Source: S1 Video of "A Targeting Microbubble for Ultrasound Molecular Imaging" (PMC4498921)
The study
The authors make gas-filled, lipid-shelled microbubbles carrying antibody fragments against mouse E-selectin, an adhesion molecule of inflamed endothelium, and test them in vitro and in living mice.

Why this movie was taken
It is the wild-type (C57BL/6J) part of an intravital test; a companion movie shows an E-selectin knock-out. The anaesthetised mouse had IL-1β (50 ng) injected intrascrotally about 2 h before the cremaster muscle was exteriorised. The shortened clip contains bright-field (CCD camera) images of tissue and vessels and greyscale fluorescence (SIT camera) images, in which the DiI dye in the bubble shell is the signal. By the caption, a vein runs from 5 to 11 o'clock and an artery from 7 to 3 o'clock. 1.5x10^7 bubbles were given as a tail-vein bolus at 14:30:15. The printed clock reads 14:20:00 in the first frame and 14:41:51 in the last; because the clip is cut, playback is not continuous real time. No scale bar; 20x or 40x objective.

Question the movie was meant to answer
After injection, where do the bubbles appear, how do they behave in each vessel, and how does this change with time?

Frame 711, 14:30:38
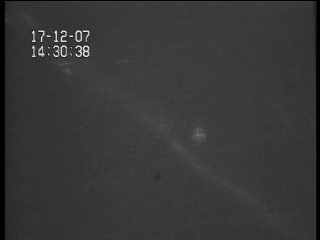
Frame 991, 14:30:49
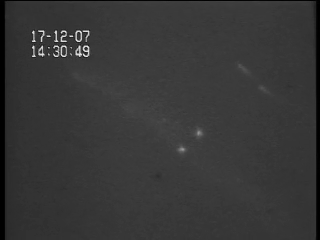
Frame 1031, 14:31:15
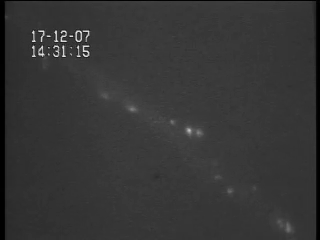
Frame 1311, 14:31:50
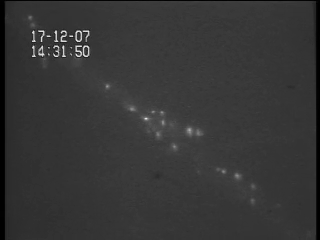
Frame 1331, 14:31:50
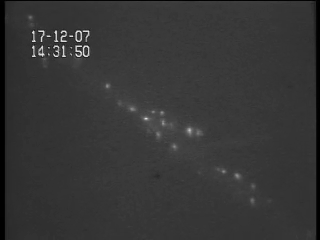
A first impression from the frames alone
Most venous capture follows the visible bolus, so held bubbles may creep in along the wall from upstream. Seen: arterial and venous streaks are most frequent between about 14:30:22 and 14:30:47, yet only two bubbles are held at 14:30:50. About twelve spots are present at 14:31:15 and about twenty near 14:31:45, when streaks are rarer. If bubbles were caught straight from the free stream, arrests should follow the streak rate more closely. Inference: many held bubbles may tether first in upstream venules and reach this field late by stop-and-go travel. The halting bubbles entering from the 5 o'clock side support this. Recirculation, or a bolus peak hidden in the 25 s cuts, could give the same delay.

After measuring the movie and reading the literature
Bubbles stick late; some move and stick again
In one inflamed mouse vein most bubbles became stuck 35 to 90 seconds after injection, while free bubbles were still passing; a few were seen to let go, move a short way along the vein and stop again, but the cuts in the film hide where most of the stuck ones came from.

First, what could not be settled: the film is cut for 25 s at a time, and 8 and then 13 new held sites appear across the first two cuts. The share of bubbles that crept in cannot be measured, and two results count against creep as the main route (below).

The late rise is real. Held sites go from 2 at 14:30:50 to 8-10 at 14:31:15-20 and 16-19 at 14:31:45-50; the control before arrival gives none. Fig 4B of the paper already plots this rise and its plateau near 2 min.

The reader's contrast with the streaks fails for the vein. Arterial streaks fade by 14:31:15, but long venous streaks run at about 0.5 per second before 14:30:50 and 0.7 at 14:31:15 and 14:31:45. At least one late episode is a hop of held bubbles, so these are upper bounds. In the single knock-out, arterial signal falls between 30-35 s and 60-65 s while venous signal is highest at 60-65 s and still present at 120 s. Later emptying of the vein could therefore explain much of the delay.

Movement and re-arrest do occur. Four bubbles moved 40 px or more slowly downstream in view. At frame 1069 two held spots go and two appear about 60 px on within half a second; that they are the same bubbles is inferred. The knock-out vein shows no pause of 0.6 s or more in 8 clips, against 25 short pauses in ten wild-type clips, a number inflated by crowding. This fits E-selectin adhesion, in one animal each, but the cause is not tested.

Against creep as the main source: none of the four long creepers was shown to hold for over 3 s; one left and two were not at their stop site after the cut. Both holds before 14:30:50 were quick stops. Against direct capture alone: of five holds over 3 s starting in view after 14:31:15, none was a clear catch from a fast streak; three had an inferred slow or held source, one crept under 10 px, and one is ambiguous. Of five new sites at 14:31:20, two remained 25 s later and three did not.

The paper says rolling was rare and detachment infrequent; this film, one field in one mouse, cannot overturn that. Rolling before firm hold is known for selectin-ligand bubbles in a flow chamber (PMC5668440). I rate this a minor new case of a known kind.

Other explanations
R1, late venous bolus or recirculation with direct capture only (about 20%). For: tests a and b; both early holds were quick stops. Against: 0 of 5 later in-view holds over 3 s was a clear direct catch.
R2, the reader's strong form, most held bubbles tether upstream and creep in (about 12%). For: some bubbles enter slowly from or near the 5 o'clock edge. Against: venous streaks were not rarer; 0 of 4 followed long creepers was shown to hold over 3 s; one left and two were not at their stop site after the cut. Not excluded, because 8 and 13 new sites arise inside cuts.
R3, artefact of focus, gain or bleaching (about 3%). Against: background 46-53, control count 0, rise present at thresholds 6, 8 and 12.
R4, capture efficiency rising with time, for example held bubbles slowing later ones (about 5%); not testable.

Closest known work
Nearest opened: PMC4498921 itself; same movie, gives the accumulation curve and rare rolling. Left as new: release and re-arrest in view, and the venous passage outlasting the arterial one.
PMC5668440 (opened, passages read): bubbles carrying sialyl Lewis a roll slowly on activated platelets in a flow chamber; a second antibody ligand gives more firm arrest after rolling. Same: targeted bubbles rolling, then held. Differs: in vitro, platelets, natural ligand. Left as new: in-view hop and re-arrest of anti-E-selectin F(ab') bubbles in a living venule.
PMC8878664, PMC6816780, PMC5663538: not opened, search openings only; bubble binding efficacy, or cell rolling on selectins. Search reached only PubMed Central titles and abstracts.

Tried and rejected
My first report misdated the KO clip of frames 909-1029 as 45-50 s; its clock, 12:59:05-10, makes it 30-35 s. It also claimed 4 of 5 new sites had a slow or held source; by the paper's 3-s rule only 3 of those 5 sites qualify, and their sources are inferred, so I narrowed it.
First tracker missed moving bubbles. Spot following failed on the early roller and both early stops, which rest on kymograph and frames. Vein haze was too weak to use. The first KO pause mask missed a visible fixed spot at (217,22); a wider mask found it and still gave no pause in the vein. The transient filter underweights slow movers; KO bubbles look larger and blurred, so WT and KO amplitudes are not compared directly.

